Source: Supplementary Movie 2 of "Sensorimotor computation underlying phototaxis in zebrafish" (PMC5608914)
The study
The authors combine behavioural tests, calcium imaging of large parts of the brain, optogenetic stimulation and modelling in zebrafish larvae to study how the animals orient towards light. Part of the work concerns spontaneous saccades, rapid shifts of both eyes to the left or right.

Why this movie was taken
To record brain activity while eye movements are monitored. Nearly all neurons express the calcium reporter GCaMP6f (elavl3:GCaMP6f). One-photon light-sheet imaging, 20 brain sections per stack, one stack per second, for 1 h; the sequence shown is an average over multiple saccades. Grey is the brain image; colour marks fluorescence transients of individual voxels, blue for rightward and red for leftward saccades. Panels are labelled sagittal sections (top left), dorso-ventral projection (top right) and coronal sections (bottom right); the eye camera view is bottom left, with a coloured arrow above it and a clock below. The clock reads 1 s in the first frame and 20 s in the last; what its zero refers to is not stated. Scale bar 100 µm.

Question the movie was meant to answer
Where and when does neural activity change around leftward and rightward saccades?

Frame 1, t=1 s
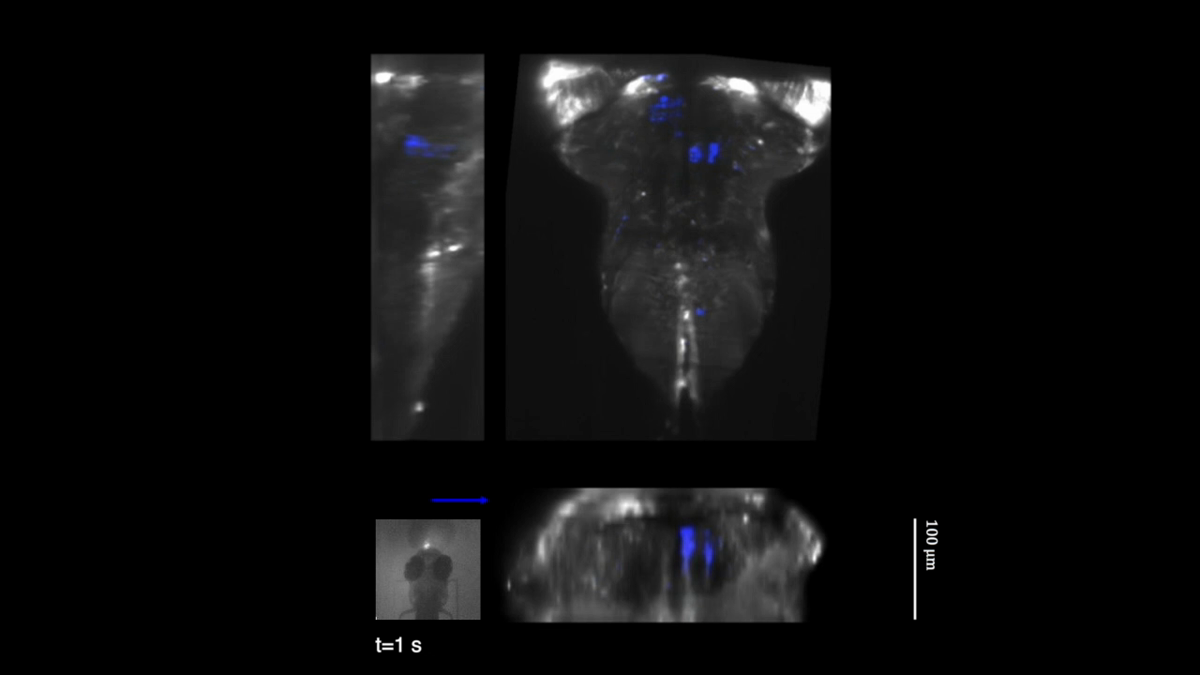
The system is the gaze-shifting network of a zebrafish larva, seen mainly in the hindbrain, with rostral at the top of the dorsal projection. In vertebrates, abducens motor neurons drive each eye's lateral rectus, while internuclear neurons recruit oculomotor neurons for the other eye's medial rectus, so both eyes turn together. Burst neurons supply the rapid movement and integrator neurons hold the new position. In other work, left and right populations in rhombomeres 2–3, which probably inhibit each other, alternate slowly and bias turning; each has a medial glutamatergic and a lateral, mainly GABAergic, cluster (PMC4841782). Neurons carry GCaMP6f, which brightens as spiking raises calcium. The experiment averages many spontaneous saccades to ask which neurons change activity, and when, for each direction.

Now the network is in a rightward-associated state: the arrow points right, and only rightward transients are marked. Two compact groups, one medial and one lateral, are active just right of the midline in the anterior hindbrain, and the coronal section shows them as dorsoventral columns. They probably belong to that direction-biasing circuit, though their transmitters are not reported here. A sparser group is active farther rostrally, left of the midline, with a small caudal spot on the right, so activity is localized but not strictly one-sided. Stack-by-stack sampling and slow calcium signals cannot show whether these cells lead or follow the saccade.

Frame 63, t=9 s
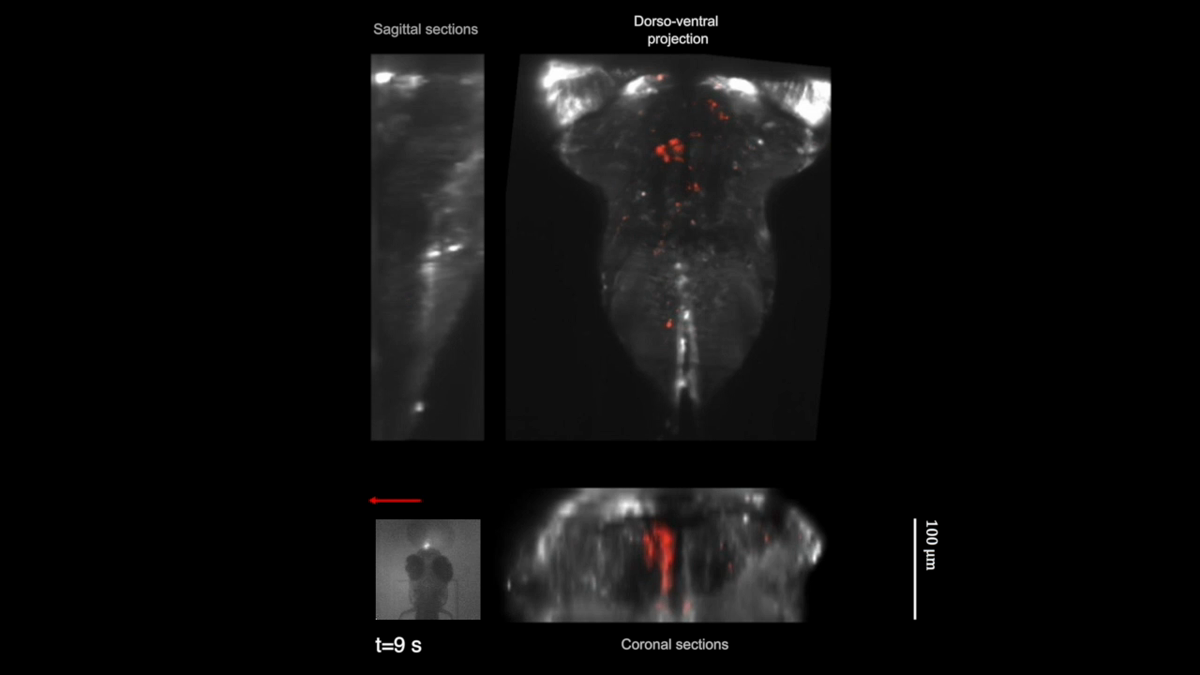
The network switches from a rightward to a leftward state. The rightward groups fade almost completely by 3 s. From about 2 s, before the eyes move, a small group at the dorsal margin of the caudal hindbrain near the midline brightens. It may help prepare the next saccade: other work finds hindbrain neurons whose activity climbs seconds before spontaneous saccades, and cites an early report of such a region in dorsal rhombomere 7 (PMC8260785). At 4 s the eyes turn and a midline-to-left chain running caudally lights up; by 5 s a tall column left of the midline in the anterior hindbrain and lateral cells, mainly on the right, have joined. Most of the chain and lateral signal is lost within one or two seconds, probably saccade-locked bursting or movement-related input. The left column is still active at 9 s, though already well below its peak, which suggests outlasting firing that holds or biases gaze, although stronger signals also stay above threshold longer.

The pattern roughly mirrors the rightward one: medial hindbrain and caudal spot on the saccade side, rostral group opposite. That opposite-side group fits the tonic neurons with contraversive tuning reported in rhombomere 1, just ahead of ipsiversive cells in rhombomeres 2–3 (PMC8260785). Alternation fits mutual inhibition but does not prove it, because these are averaged saccades.

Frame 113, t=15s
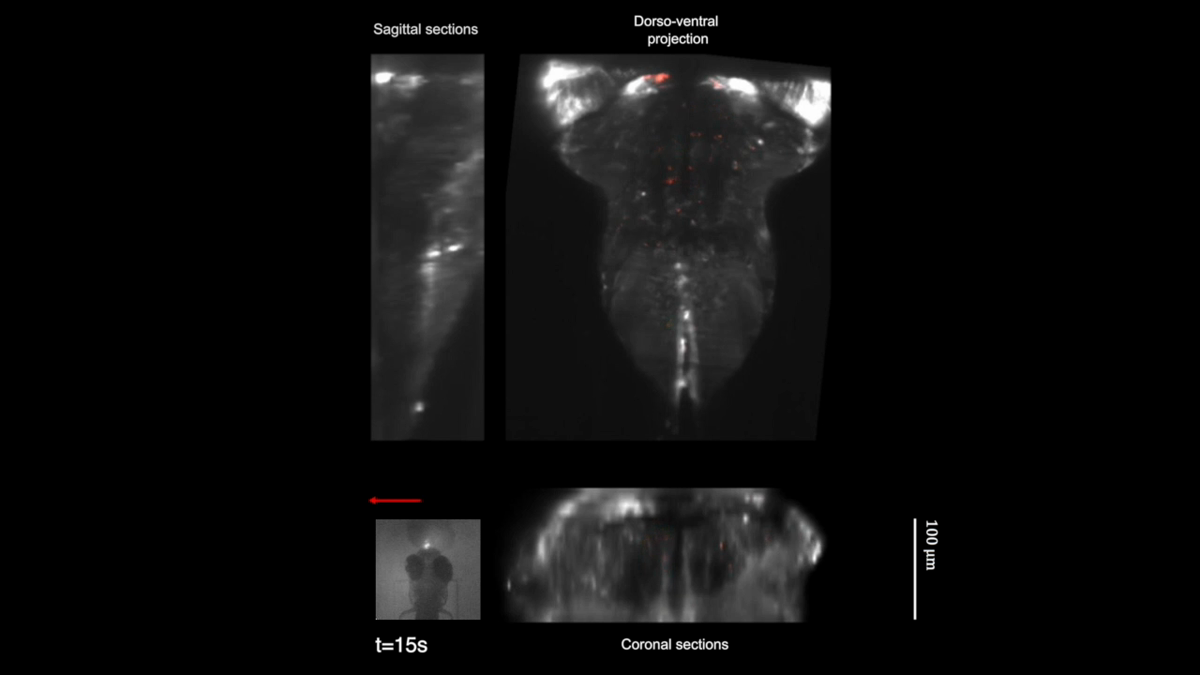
The leftward state is running down: the left anterior hindbrain neurons lose their elevated calcium while the eyes show no clear reversal and the arrow still points left. The column has about half its peak signal at 9–10 s, lingers near that level to about 11 s, then falls through 12–14 s with its ventral part gone first, and is almost gone by 15 s. The right rostral group drops earlier, to about a quarter by 10 s, while the left caudal spot fades slowly to 14 s. Because the column outlasted the brief saccade-locked activity by many seconds, longer than GCaMP6f's usual decay, its neurons probably kept firing and then slowed through adaptation or weakening recurrent excitation. In other work this region also decays over 5–10 s after each turn (PMC4841782).

If the eyes are still held left, the earlier suggestion that this column holds gaze weakens; a slow directional bias fits better, though subthreshold firing may remain. The right anterior columns stay essentially silent, so they did not visibly end this state. A small group just left of the midline, slightly caudal to the column, instead brightens from about 13 s to the end: it could be a pre-saccadic build-up. Cells at the rostral margin also brighten from about 12 s, mostly on the left, with unknown identity and role.

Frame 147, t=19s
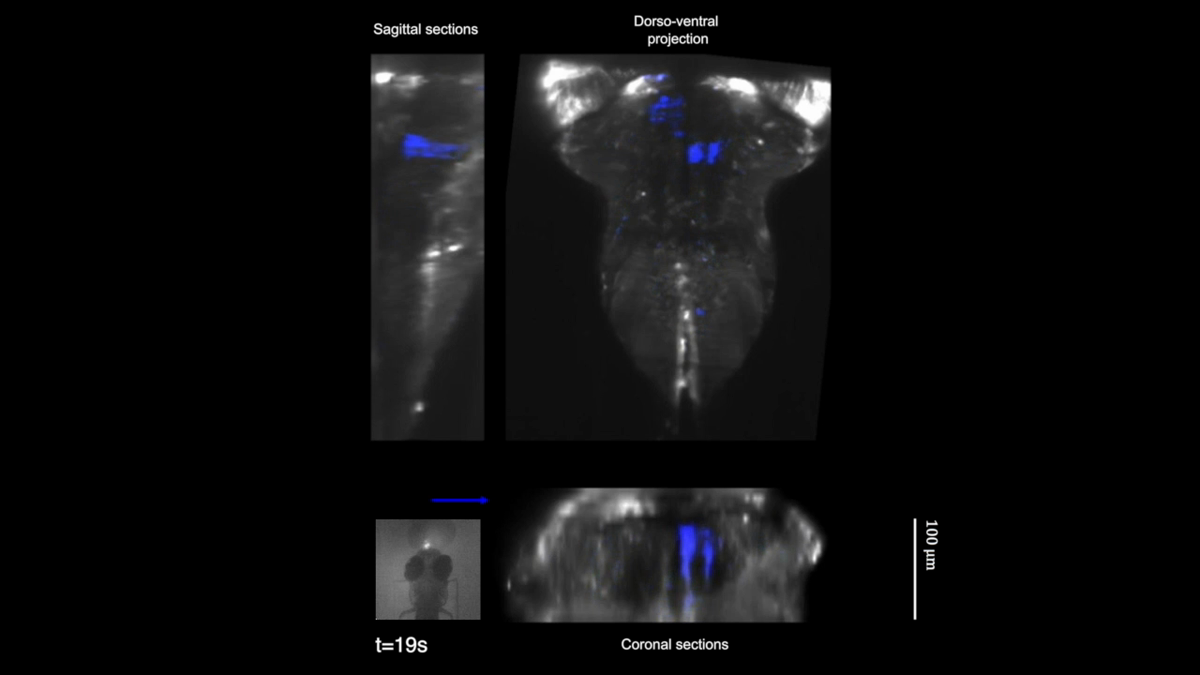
The network flips to the rightward state, recruiting neurons in sequence. At 16 s, as the arrow reverses and the eyes reorient, a midline-to-right chain is strongest in the caudal hindbrain, while the right anterior columns have only about a third of the signal they reach next. Lateral cells, mainly on the left, are already active, and so is a group just left of the midline, where a small signal had been growing since about 13 s. By 17 s the columns are at full strength, the lateral cells peak, and the caudal chain is fading. The chain probably includes saccade-burst neurons, with the columns building up more slowly through recurrent excitation; calcium kinetics and stack-by-stack sampling leave the true order of firing unproven. The left midline group's early rise before a rightward saccade matches the mostly contraversive pre-saccadic neurons described elsewhere (PMC8260785).

By 19 s the columns, left rostral group and right caudal spot persist, closely mirroring the late leftward state. The columns again thin ventrally first. The 1 s pattern was therefore probably the tail of a rightward state.

The left column was nearly silent before the switch, which fits release from mutual inhibition, but averaging could have set that interval. The left rostral-margin signal drops to a trace at the switch and returns by 17–19 s.

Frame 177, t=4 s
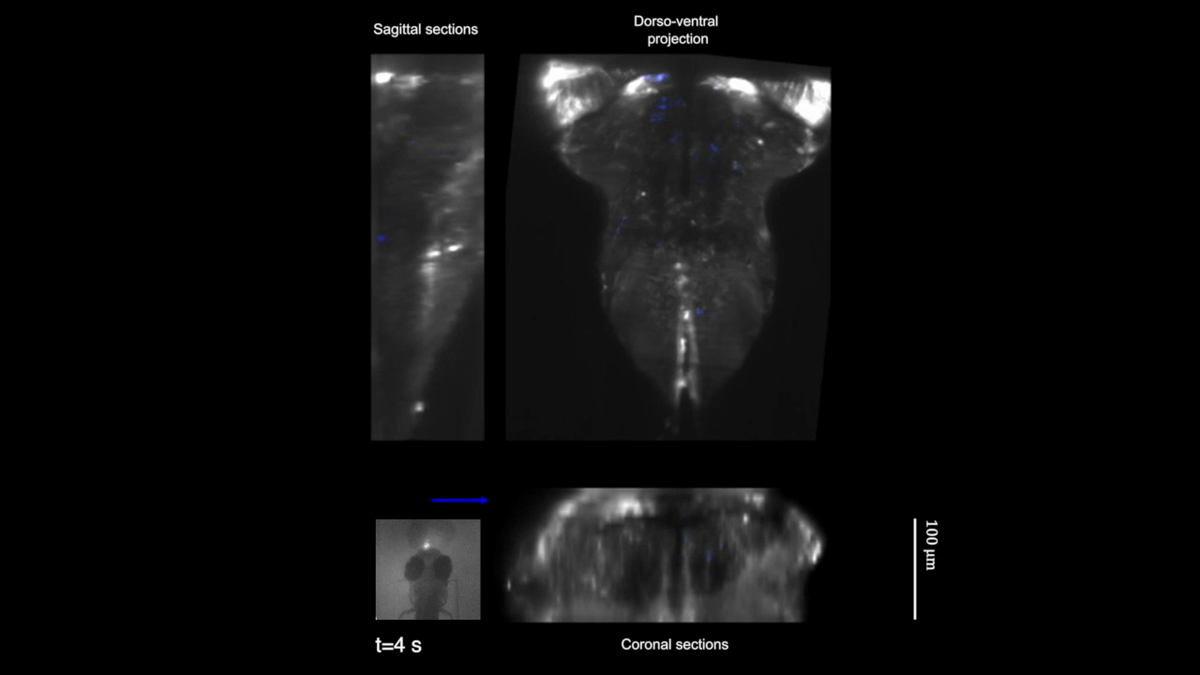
The rightward state runs down while a first sign of the next saccade appears. The clock has wrapped to 1 s and the averaged cycle is replaying, so this is not an independent repeat; but the fade continues smoothly across the join, which supports reading the opening pattern as the tail of this state. The medial right column retreats dorsally, the lateral one shrinks to a mid-depth remnant, and by 3–4 s both are nearly silent while the eyes show no reversal and the left column stays silent. As after the leftward saccade, these neurons probably lose drive through adaptation or weakening recurrent excitation. From about 2 s a compact group at the dorsal margin of the caudal hindbrain grows in the sagittal section. It could be a build-up toward the leftward saccade, although averaging intervals of different length might smear the next burst backward.

The right caudal spot and sparse left rostral cells outlast the columns. If they are still firing, they are better candidates for holding eye position: other work places ipsiversive integrator neurons in rhombomeres 7–8 and contraversive tonic neurons in rhombomere 1 (PMC8260785), though a display threshold could produce the difference. Left rostral-margin cells barely change, which further separates them from the columns' cycle.

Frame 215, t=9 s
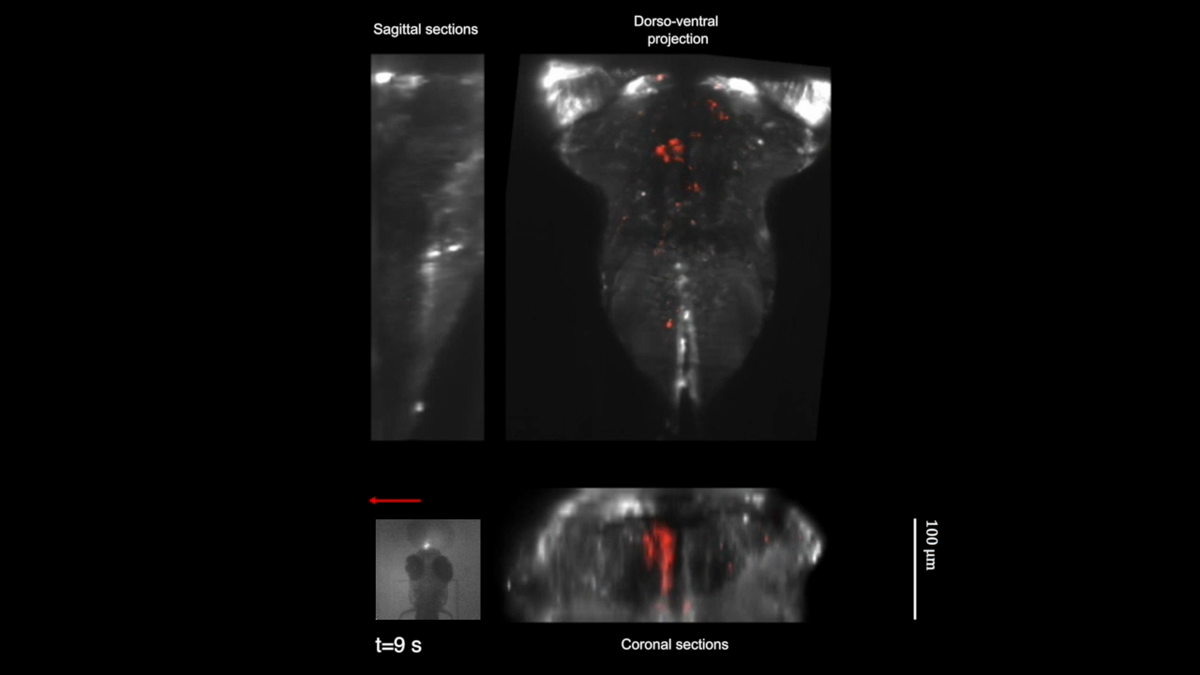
The network makes the leftward switch again in the replayed cycle, so this is not an independent repeat. At 4 s the eyes reorient and the midline-to-left caudal chain lights up at its strongest, while the left anterior column is still only a small spot; by 5 s the column is near full strength and lateral cells, mainly on the right, have joined. The rightward switch likewise showed its chain before its columns were full, so both directions share this order as displayed. The small dorsal group that had grown before the saccade is largest at the switch and then disappears, as expected if a build-up ended in a burst.

Shutdown is staged. The lateral cells and most of the chain fade by 6 s, as expected after a brief burst or movement-related input. A ventral group just right of the midline persists to about 7 s. The left column narrows to about half its peak signal by 9 s, with weaker right rostral and left caudal signals, probably reflecting prolonged but declining firing.

The left rostral-margin signal drops out at the switch and is faintly back by 7 s, though it stays weak to 9 s. It therefore changes within the cycle but appears after either saccade, perhaps recovering between saccades.

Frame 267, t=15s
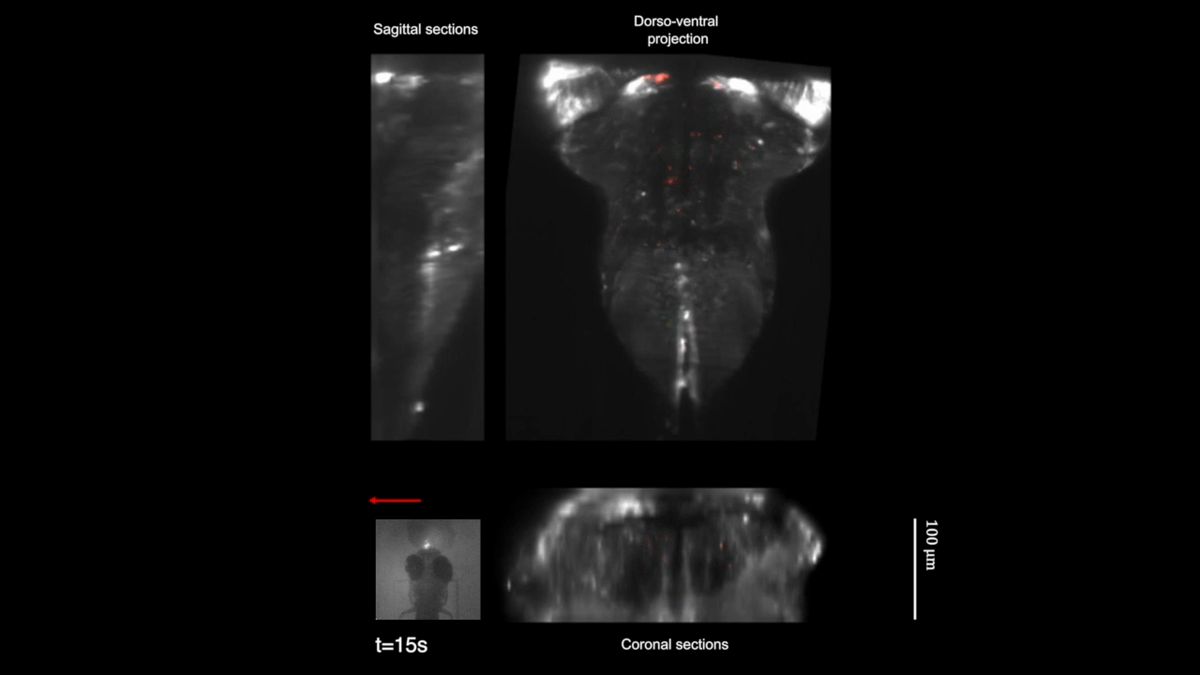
The leftward state runs down again in the replayed cycle, so the match with the first pass is not independent confirmation. The left anterior column is already at about half its peak signal at 9–10 s, changes little to 11 s, and loses most of the rest between 12 and 14 s. Its ventral part again goes first. This is a slow decline with a shoulder rather than a flat plateau; adaptation or gradually weakening recurrent excitation would fit, and the shoulder alone does not require a sudden failure of self-sustaining firing.

The eyes show no clear reversal and the right anterior columns stay silent. The right rostral group falls earlier than the column while the left caudal spot lingers to about 14 s, so only the caudal spot behaves like its rightward counterpart. That keeps it the better candidate for an eye-position-holding role.

The left rostral-margin signal strengthens as the column declines, and a weaker right-sided signal joins by 14–15 s. A small group just left of the midline, slightly caudal to the column, also brightens steadily from about 13 s. Both fit a build-up between saccades, but their source is unknown.

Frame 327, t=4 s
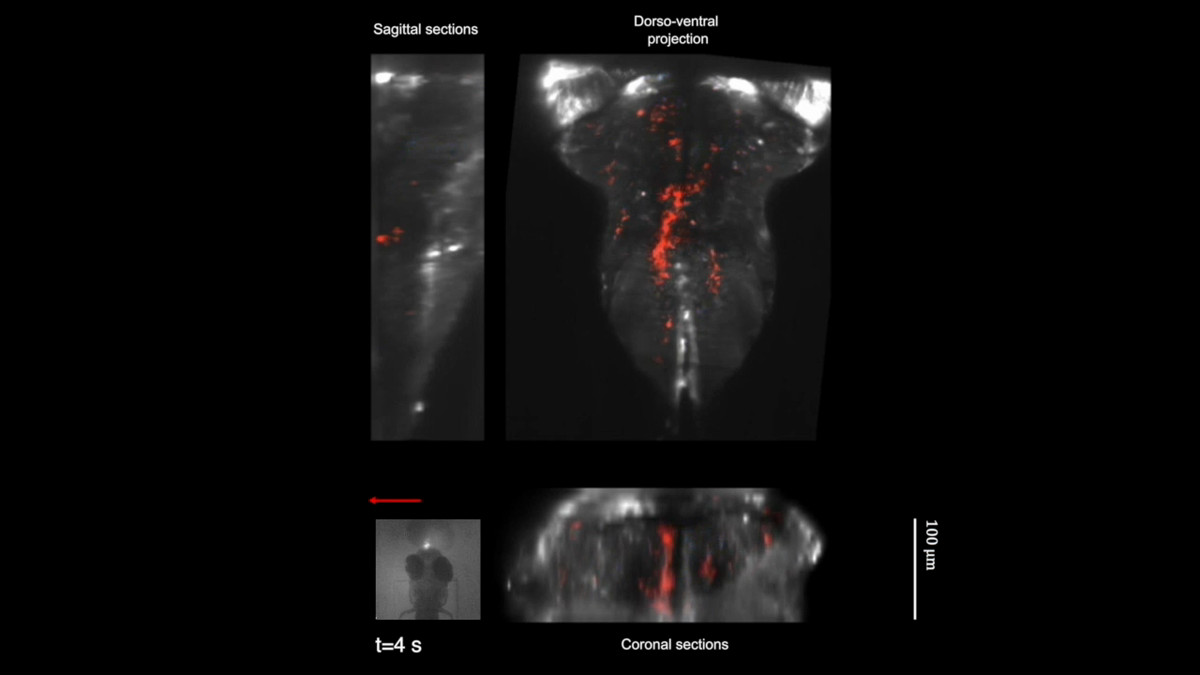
The network runs through the replayed rightward state and is caught again as it flips left. The right anterior columns are tall at 17 s, lose their ventral part through 20 s, and are reduced to remnants by 2 s. Left rostral cells and the right caudal spot persist, as before, and the small dorsal group in the caudal hindbrain brightens again in the last two seconds before the switch.

At 4 s the arrow has reversed and caudal hindbrain neurons form a dense chain from the midline to the left, with a smaller right-sided group and scattered lateral cells. In the dorsal projection the left anterior column is only a small spot. The chain probably includes burst neurons: the study's own gaze maps place velocity-tuned cells in similar paired rows on the saccade side, behind the anterior position-tuned clusters (Supplementary Movie 3). Recurrent excitation may build the column more slowly; stack-by-stack sampling cannot prove firing order.

The left rostral region, linked earlier to the rightward state, brightens at this switch too. It may respond around both saccades, though residual calcium could contribute; the direction marking follows the last saccade and does not itself show a cell's preference.

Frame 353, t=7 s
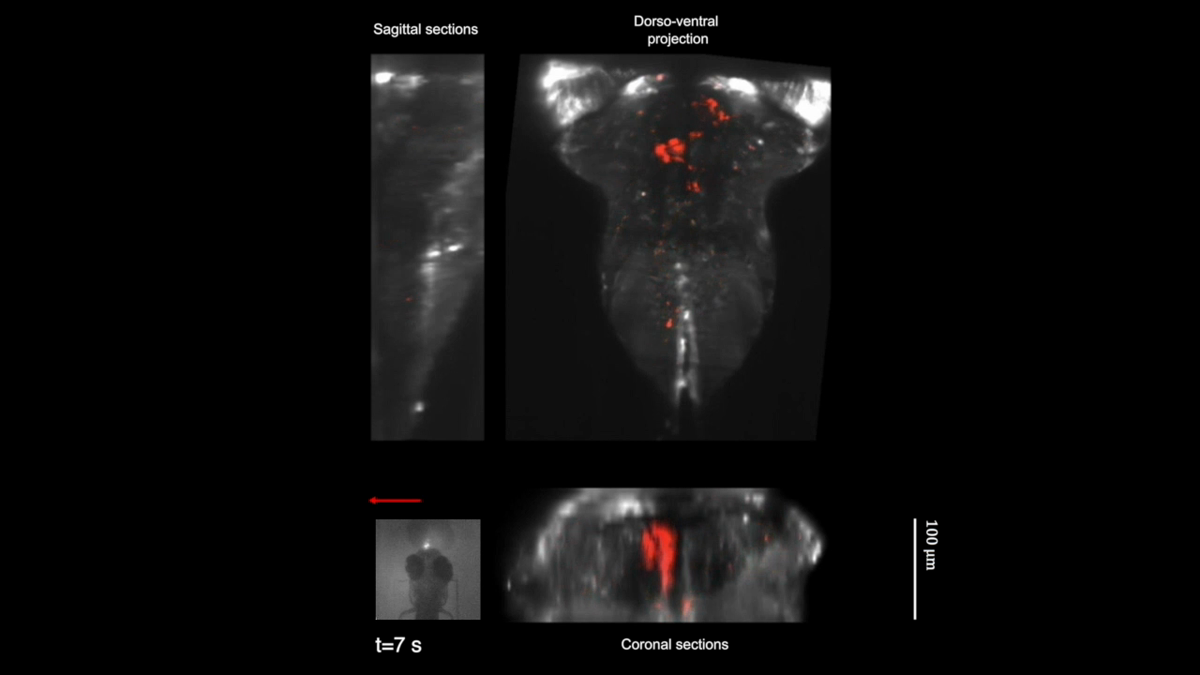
The leftward network hands over from a brief saccade-linked burst to a smaller, persistent set of neurons. Between 4 and 5 s the caudal midline-to-left chain loses about half its signal and the small right-sided group almost vanishes, as expected if these cells fired only briefly around the eye movement. As they fall, the left anterior column reaches full strength and the right rostral group appears, and both remain strong at 7 s. Burst neurons might feed the column, whose recurrent excitation would then sustain it, but both could instead share an upstream trigger. This is still the replayed cycle.

Lateral cells, mainly on the right, are brightest at 5 s and mostly gone by 7 s, and the ventral group right of the midline also shrinks.

The left rostral cells' leftward signal largely disappears by 5 s, so their response at this switch is transient, unlike the sustained right rostral group. A small left rostral-margin spot is back by 7 s.

